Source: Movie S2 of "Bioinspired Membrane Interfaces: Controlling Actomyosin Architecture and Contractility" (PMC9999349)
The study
The authors build a cell-free minimal actin cortex. Pre-polymerized actin filaments are attached to a flat, glass-supported lipid bilayer through the linker protein ezrin (active mutant T567D), which binds the lipid PtdIns[4,5]P2. They vary the lipid composition, including the negatively charged lipid POPS, and study the actin network.

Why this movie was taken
It shows a network on a bilayer containing POPS (17 mol % in these experiments) when bipolar filaments of rabbit skeletal muscle myosin II are added with ATP. PtdIns[4,5]P2 is probably 3 mol %, as in the related figure, but this is not stated for the movie. Dual-colour TIRF microscopy, single merged view: F-actin magenta (ATTO 594), myosin II green (DyLight 488); overlap looks white. The printed clock runs from -18 to 730 s over 450 frames; zero is probably initial myosin binding, as in the figure. Scale bar 20 µm. The round bright area is the field of view, not a cell.

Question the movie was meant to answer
What, if anything, happens to the organization of the membrane-bound actin network after myosin II is added, and where and when?

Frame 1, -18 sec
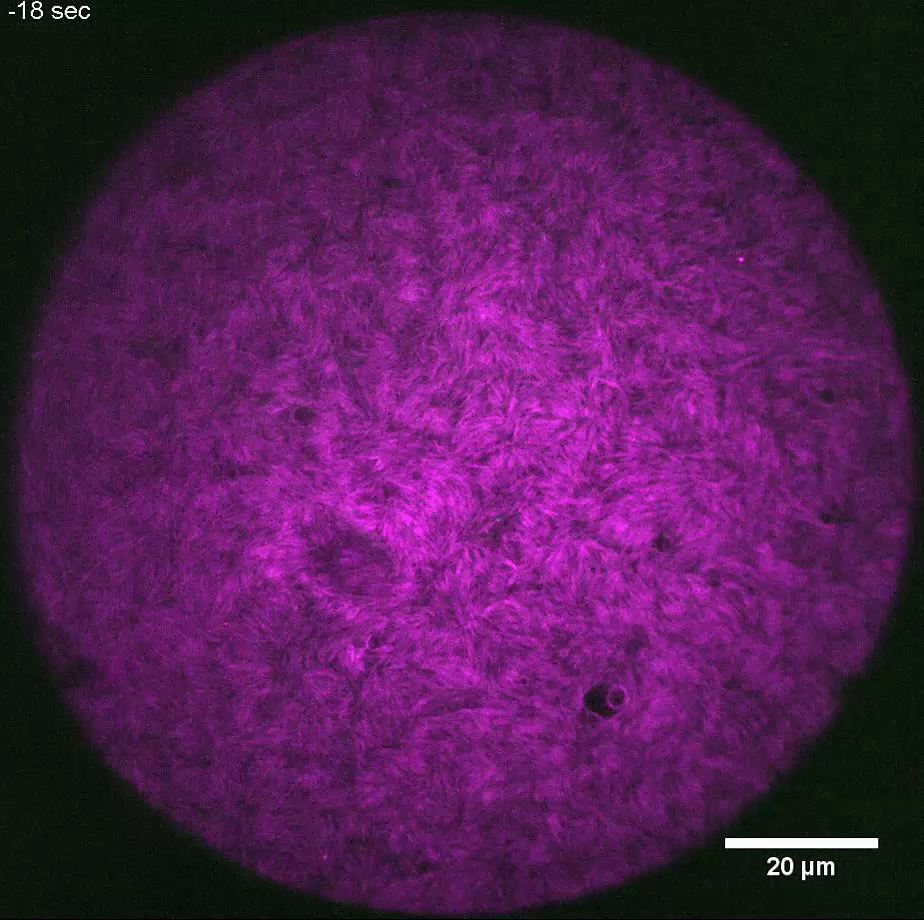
This is a cell cortex reduced to its essentials: actin filaments lying on a fluid lipid bilayer, held by ezrin, whose T567D mutation keeps it in the open state that binds PtdIns[4,5]P2 on one side and F-actin on the other. In living cells, the same linkage lets a thin actomyosin layer transmit tension to the plasma membrane. Here nothing polymerizes the actin or turns it over, so any later reorganization should come mainly from myosin. Bipolar myosin II filaments, fuelled by ATP, can pull on several actin filaments at once. Whether that pulling shears, bundles or gathers the network depends on filament connectivity and on how firmly the pinning sites, which can probably drift with the lipids, resist it. The negatively charged POPS may alter that anchorage.

At -18 s the network appears to be at rest and unloaded, with no distinct myosin signal on it. Actin forms a dense, nearly continuous mat, in which filaments or thin bundles run side by side in curved patches a few micrometres wide, with no common direction across the field. Such local alignment is expected of crowded, stiff filaments confined to a plane. A few small actin-poor gaps, probably membrane defects or poorly linked spots, interrupt it. I see no asters or dense foci that would indicate contraction.

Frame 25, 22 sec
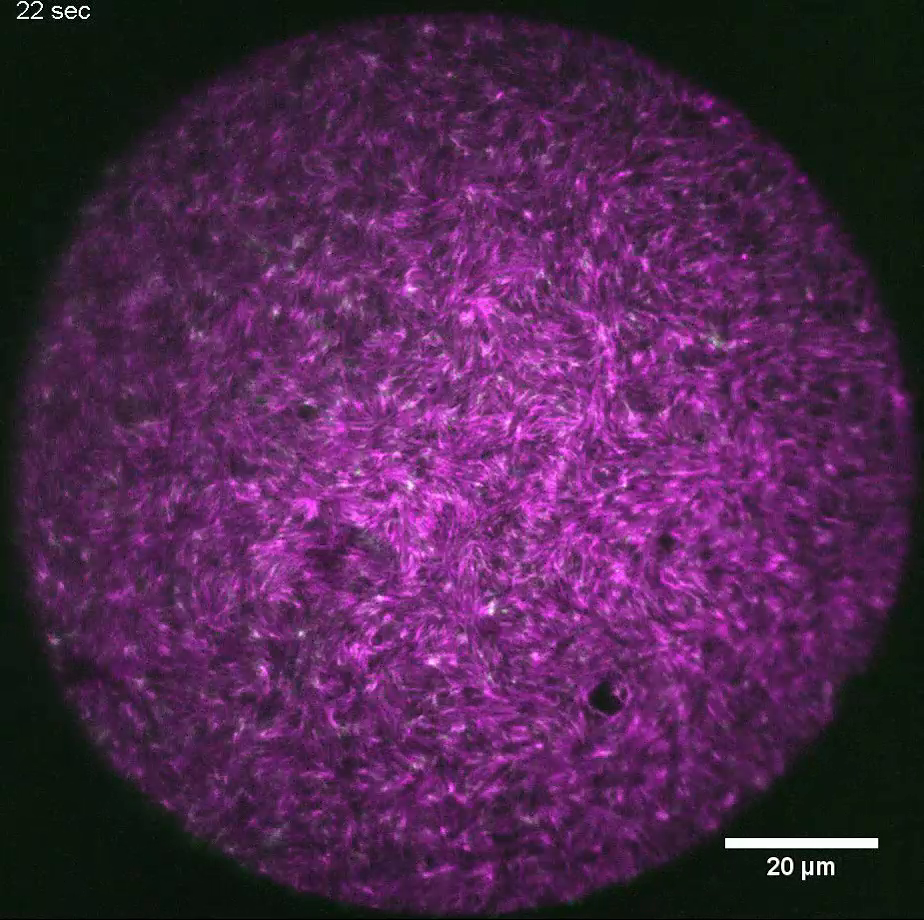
Myosin II has engaged the network and is breaking the smooth mat into many small, dense clusters. Actin stays essentially unchanged through -5 s, so the mat was stable without motors. Myosin signal rises abruptly from about -3 s, at first diffusely, and follows the filaments by 2 s, when actin texture begins to coarsen; by 8 s short bundles stand out. By 15-22 s these are brighter and separated by actin-poor gaps across the whole field, with myosin overlapping actin at scattered compact spots. Binding and rearrangement therefore start within seconds of each other, which supports zero as the onset of myosin binding.

Bipolar myosin filaments are probably bridging neighbouring actin filaments, sliding them and drawing them into bundles, with actin in the gaps supplying the clusters; some detachment is also possible. Rearrangement seems to span only a few micrometres: the large membrane gap keeps its place, although it widens from about 5 to 7 µm² as actin draws off its rim, and the bundle tract right of centre persists. The network is therefore contracting at many sites rather than toward one centre, as expected if connectivity is limited or ezrin pinning resists longer-range transport. Distinct asters are not yet clear.

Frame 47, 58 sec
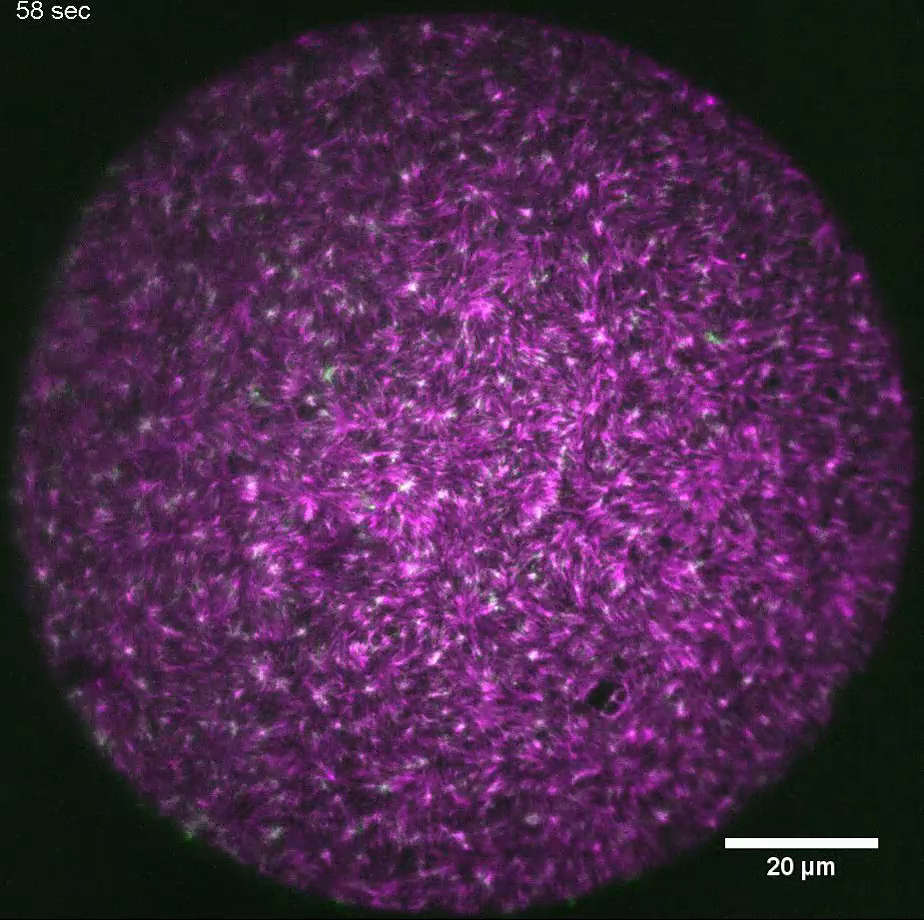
Myosin is now gathering actin into compact nodes, and the network is changing from short bundles toward many small, aster-like clusters. From 22 to 58 s, spots where myosin and actin overlap become brighter and sharper across the field. Short bundles splay from some of them, with thinned actin in between. The change is gradual, with no sudden rupture. The actin signal also falls, having been steady before myosin arrived, so a constant bleaching rate does not easily explain the loss; some filaments may be released or pulled off the membrane.

Myosin heads walk toward actin barbed ends, so bipolar filaments that reach and dwell at those ends probably pull them together and leave pointed ends outward; filament polarity is not visible here. Right of centre, short bundles line up side by side in a curved row, with myosin overlap along it, suggesting that sorting also follows the mat's original alignment.

The pattern is still being reworked: only about half of the spots at 22 s can be found within 0.7 µm of the same place at 58 s. Those that can be followed move typically 0.4 µm and rarely more than 1 µm, so contraction is local. At the large gap, the rim first rounds and widens, then by 58 s fine strands are drawn into the opening. A few myosin patches with little actin remain nearly stationary, perhaps aggregates or motors bound to the membrane.

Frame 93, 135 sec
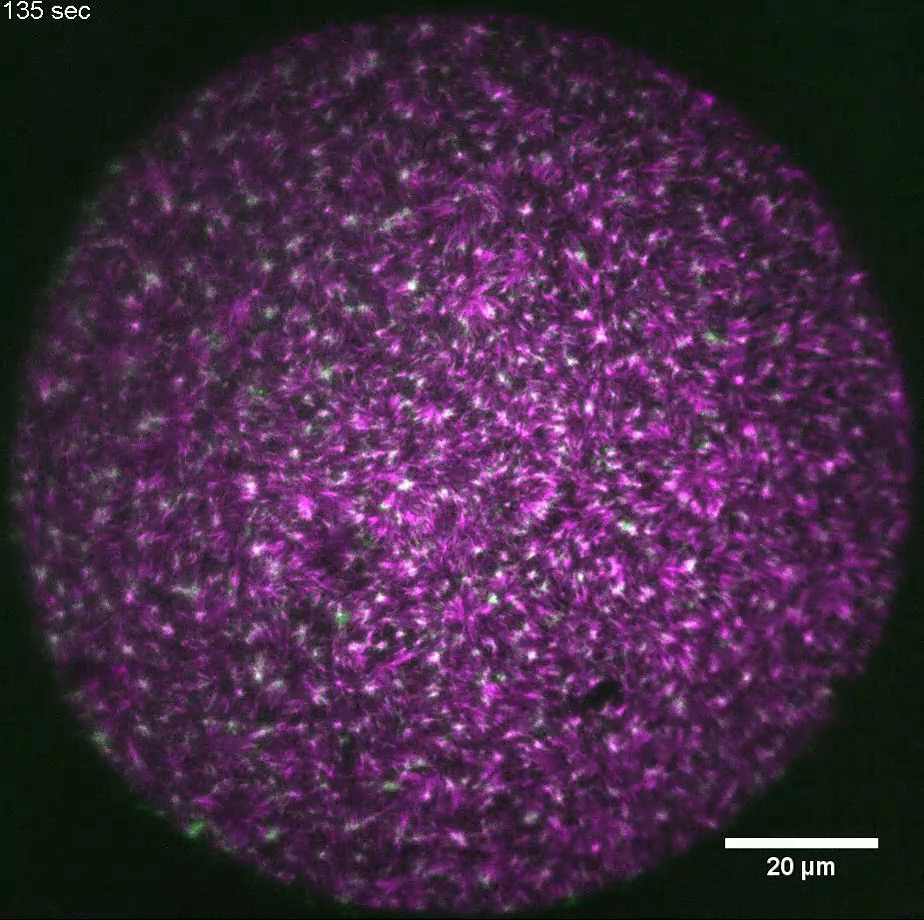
Myosin keeps condensing the network, now more slowly. Overlap spots become brighter and more compact between 58 and 135 s, while the actin around them thins and the remaining bundles look shorter. In the lower central area, bright nodes now sit inside small actin-poor halos, as expected if each node has drawn in the filaments within its reach. Myosin probably accumulates there because the clustered filaments offer more binding sites, which would reinforce the pulling.

Nodes move less than before, typically about 0.3 µm, with little clear merging, although some faint spots still appear or are lost. The curved bundle row right of centre thins and gains discrete bright spots but stays recognizable rather than being swept away. Contraction therefore remains local, probably because short connections and drag from ezrin anchors limit transport.

The large gap stays in place, but its edge does change: the fine actin loops beside it are gone by 72 s, leaving an elongated opening of about 9 µm² that then roughly holds its shape. Myosin probably pulled or tore those thin, weakly supported strands away, though detachment is possible.

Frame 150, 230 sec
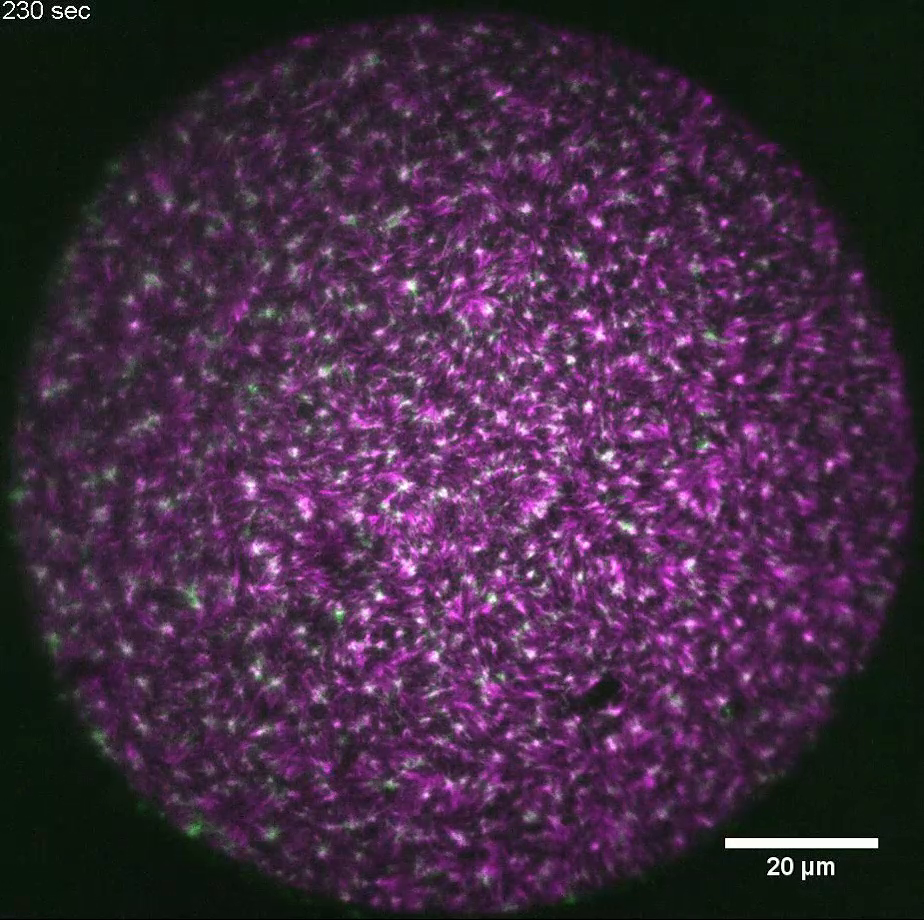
The network is settling into a nearly stationary array of small actomyosin clusters, with most of the rearrangement already done. From 135 to 230 s myosin still tightens individual nodes: overlap spots become somewhat rounder and better separated, and fine actin between them thins a little further, though bleaching may add to that dimming. The change is slow and even, and about four-fifths of the nodes can be followed in place, shifting only about 0.2 µm, with no clear merging.

Each node has probably drawn in most of the filaments it can reach, while pulls from neighbours and ezrin anchorage balance what tension remains. Falling ATP could also slow the motors and make them act more as crosslinkers: in a related minimal cortex, lower ATP lengthened myosin dwell times and the network ended jammed (PMC7175421). The movie cannot separate these explanations.

Many short bundles remain unclustered, so contraction is incomplete. The curved row right of centre is still recognizable as side-by-side bundles. The large gap keeps its general shape, which suggests little net tension pulling on its edge.

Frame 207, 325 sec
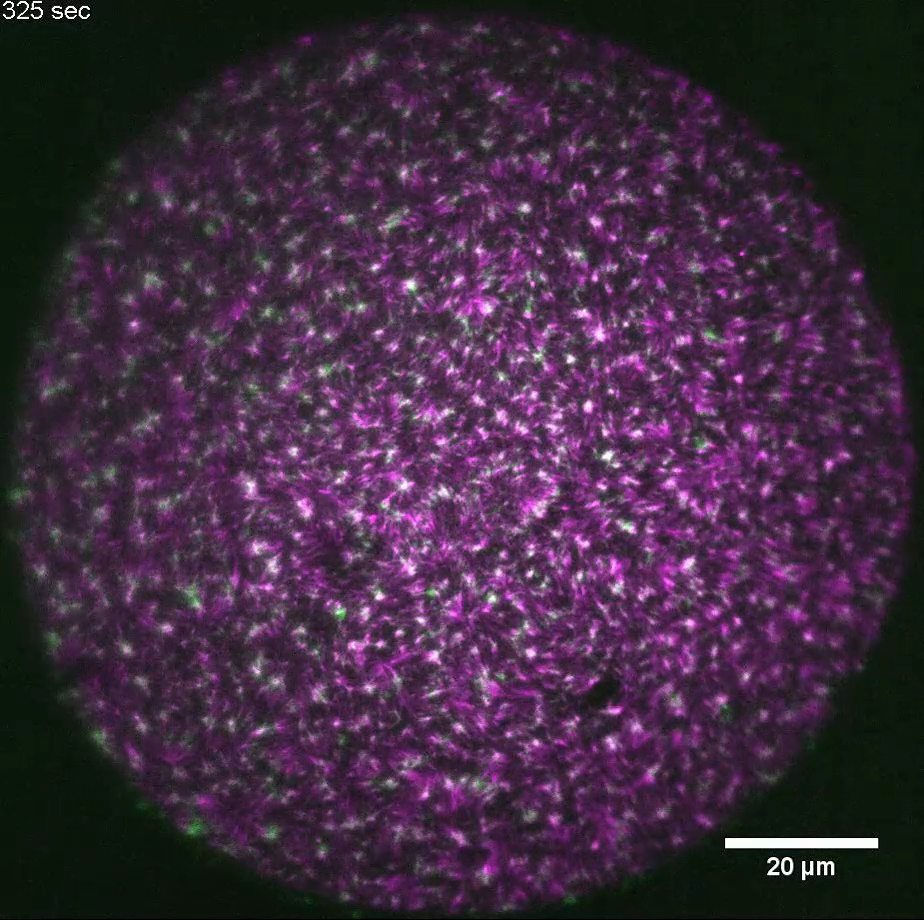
The network has nearly stopped rearranging: from 230 to 325 s nearly nine in ten myosin-rich nodes, and the short bundles around them, can be matched in place, with typical shifts near 0.1 µm and no clear merging or field-wide flow. The curved bundle row and the large gap also persist. Slight further thinning of actin between nodes is within what bleaching could produce.

The nodes do not spread out again either, so myosin probably remains attached and holds the filaments together, whether still pulling against ezrin anchorage or acting mainly as a crosslinker. In living cortices, actin turnover dissolves clusters and supplies fresh filaments for renewed contraction. Here, with no turnover, a stalled pattern can simply persist.

Myosin is not completely static: two spots to the left of the large gap, one above it and one below, brighten between about 297 and 325 s. A diffuse, actin-poor patch right of centre is also distinct by about 280 s. These are probably motors or aggregates arriving from solution, and the actin around them shows no clear response.

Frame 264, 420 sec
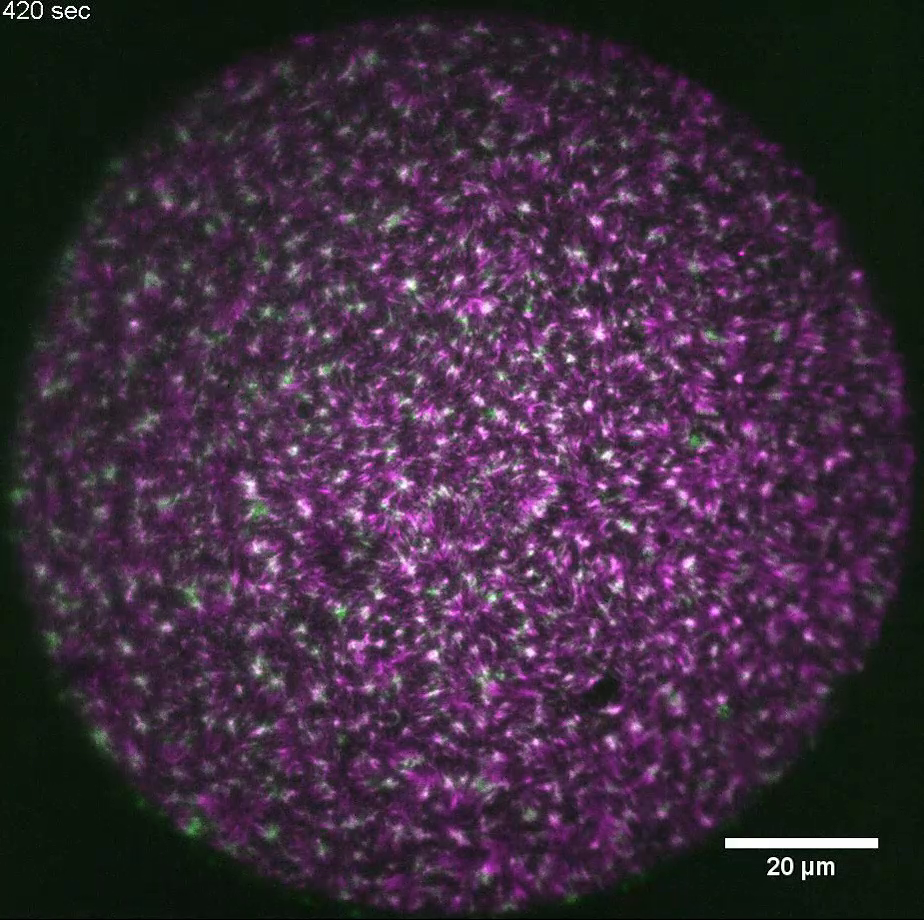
The actin network stays arrested: from 325 to 420 s its nodes, the short bundles splaying from them and the curved bundle row keep their positions, with no clear merging or dispersal. The large gap shows no lasting widening or closure, so there is no sign that slow, network-wide tension is still building. Actin between nodes dims only slightly, which bleaching could explain.

Myosin continues to change on a small scale. The diffuse patch right of centre, already present, persists in place, while two patches in the left half brighten: one near mid-height grows steadily from about 340 s, and another above it strengthens between about 390 and 420 s. The lower of the two spots left of the large gap does not keep growing. These changes probably reflect motors or aggregates still landing from solution. Neighbouring actin is not visibly drawn toward them, unlike during the first minute. Either the filaments there are already held by nodes and ezrin, or these motors are inactive or short of ATP; position alone cannot tell which.

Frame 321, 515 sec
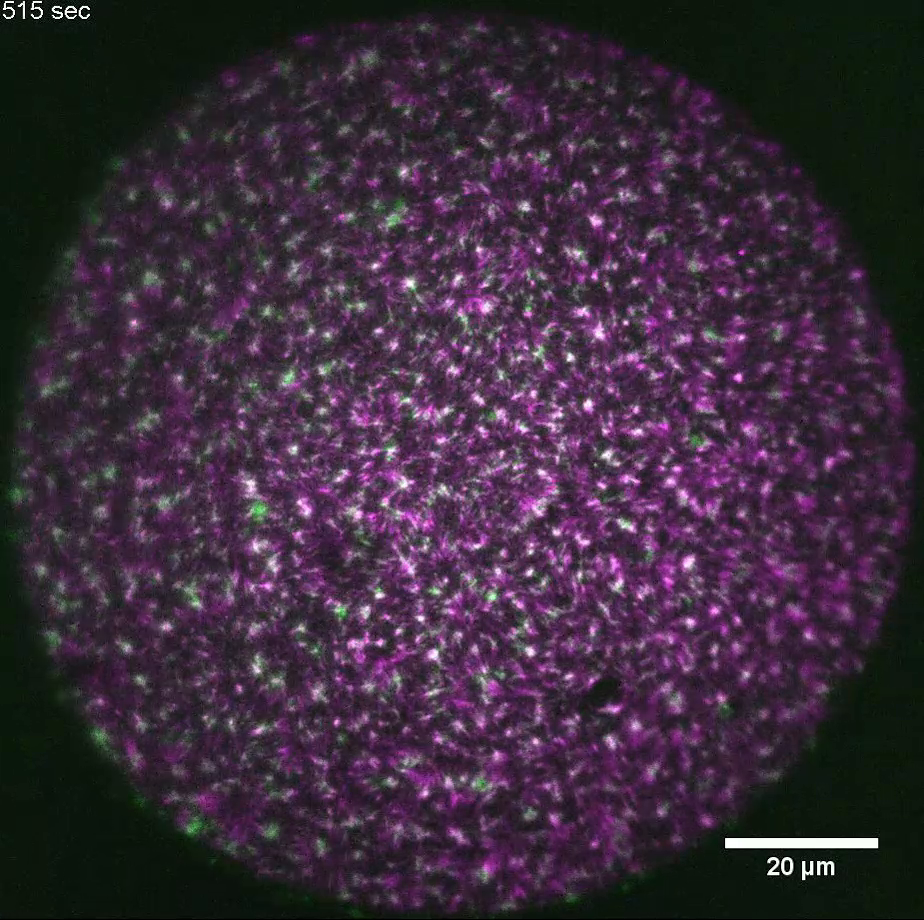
The actin network stays arrested: from 420 to 515 s its nodes, splayed bundles and curved bundle row can be matched in place, and the large gap keeps essentially the same outline. The pattern has now persisted for several minutes after most of the rearrangement ended, so the clusters are stable under these conditions. Further slight dimming of actin adds no clear evidence of filament loss, since bleaching could produce it.

Myosin still changes at isolated sites. Above and left of centre, new myosin appears beside an older elongated patch between about 475 and 490 s and remains, and a fainter patch begins in the upper left at about 505 s. An older one in the left half is brighter by 515 s. The patch right of centre persists without growing, and another, right of the large gap, fades somewhat. Such uneven gains and losses suggest that motors or aggregates still exchange with solution or regroup locally. Nearby actin again shows no inward movement, so these late changes apparently generate too little force to remodel the anchored network, or the motors involved are inactive.

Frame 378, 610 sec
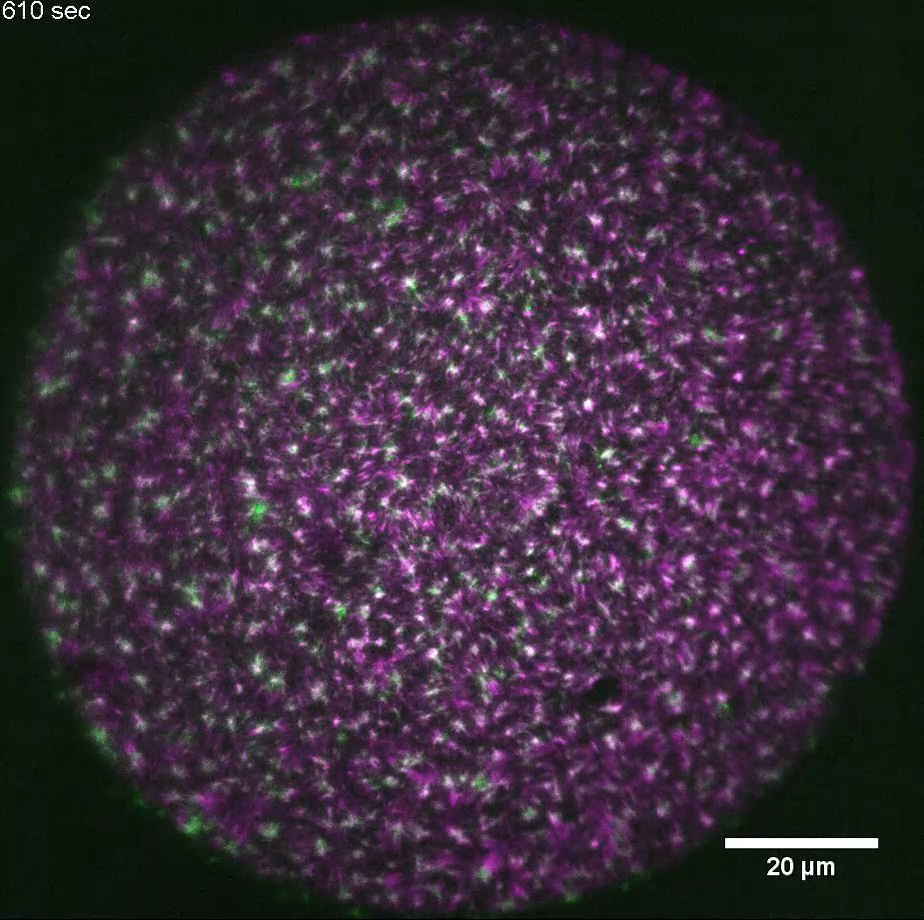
The actin network remains arrested through 610 s: its nodes, the short bundles splaying from them and the curved bundle row can be matched in place, with no clear merging, dispersal or flow. Clusters that hold for this long without actin turnover fit a jammed or crosslinked end state, though ongoing motor tension balanced by ezrin anchorage would look the same. Actin signal fades further, as bleaching would predict.

Myosin again changes at only a few sites. The patch that began in the upper left spreads sideways and brightens between about 538 and 555 s, then stays, probably as more motors or aggregates land from solution; nearby actin shows no inward movement. The older patches persist nearby and in the left half.

The large gap stays in position at about 8 µm², within the range it has shown since the arrest, so its rim shows neither clear closure nor widening. There is thus no sign of tension building or releasing at this edge.

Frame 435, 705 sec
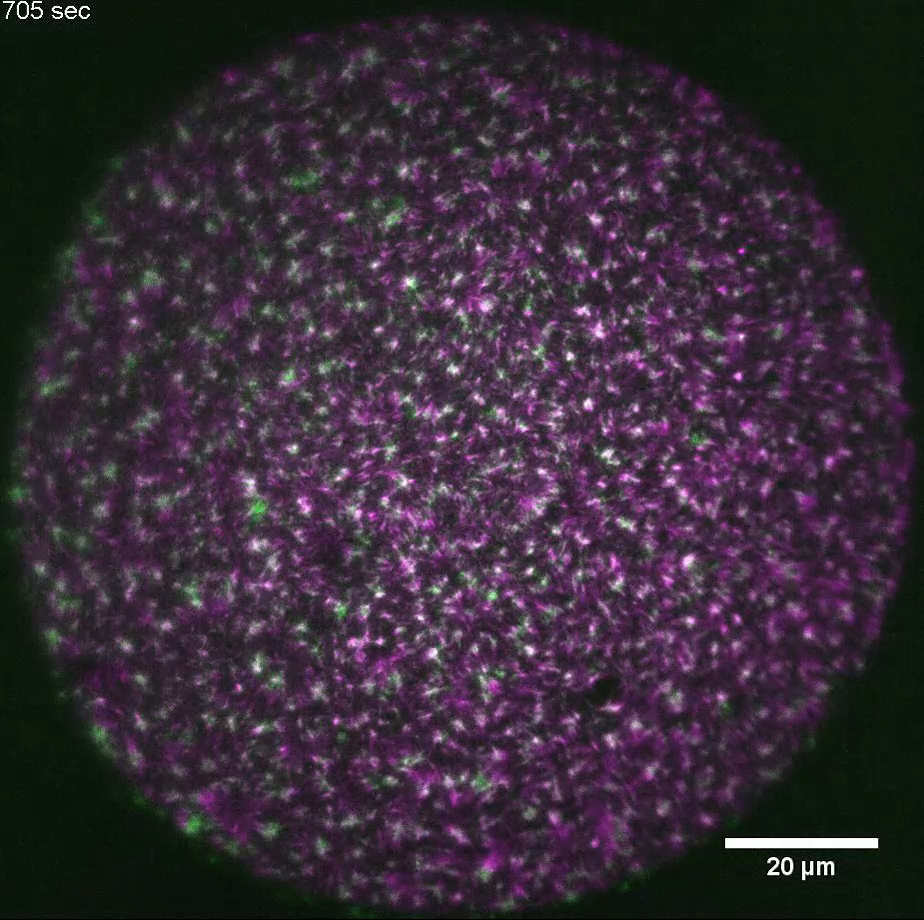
The actin network stays arrested through 705 s: its nodes, their splayed short bundles and the curved bundle row match in place, with no clear merging, dispersal or flow. The gradual dimming of actin is shared by nodes and the actin between them, which fits bleaching better than selective loss of filaments.

Myosin is mostly quiet. A small, faint new patch appears above and to the right of the large gap at about 680 s and remains, so some motors or aggregates probably still land; the upper-left one and the older patches in the left half persist, some slightly fainter. The large gap keeps its place and reads slightly smaller by 705 s, but the fading of actin around it makes that uncertain; nothing suggests tension pulling it open.

Over the whole movie, then, myosin turned a continuous mat into many micrometre-scale clusters, mostly within the first two minutes, and then stalled. Limited connectivity and ezrin anchorage probably kept contraction local. Whether the motors still pull or only crosslink remains open; in a related minimal cortex, added ATP returned a jammed network to remodelling (PMC7175421), so adding fresh ATP here, or severing a node, would help to tell.

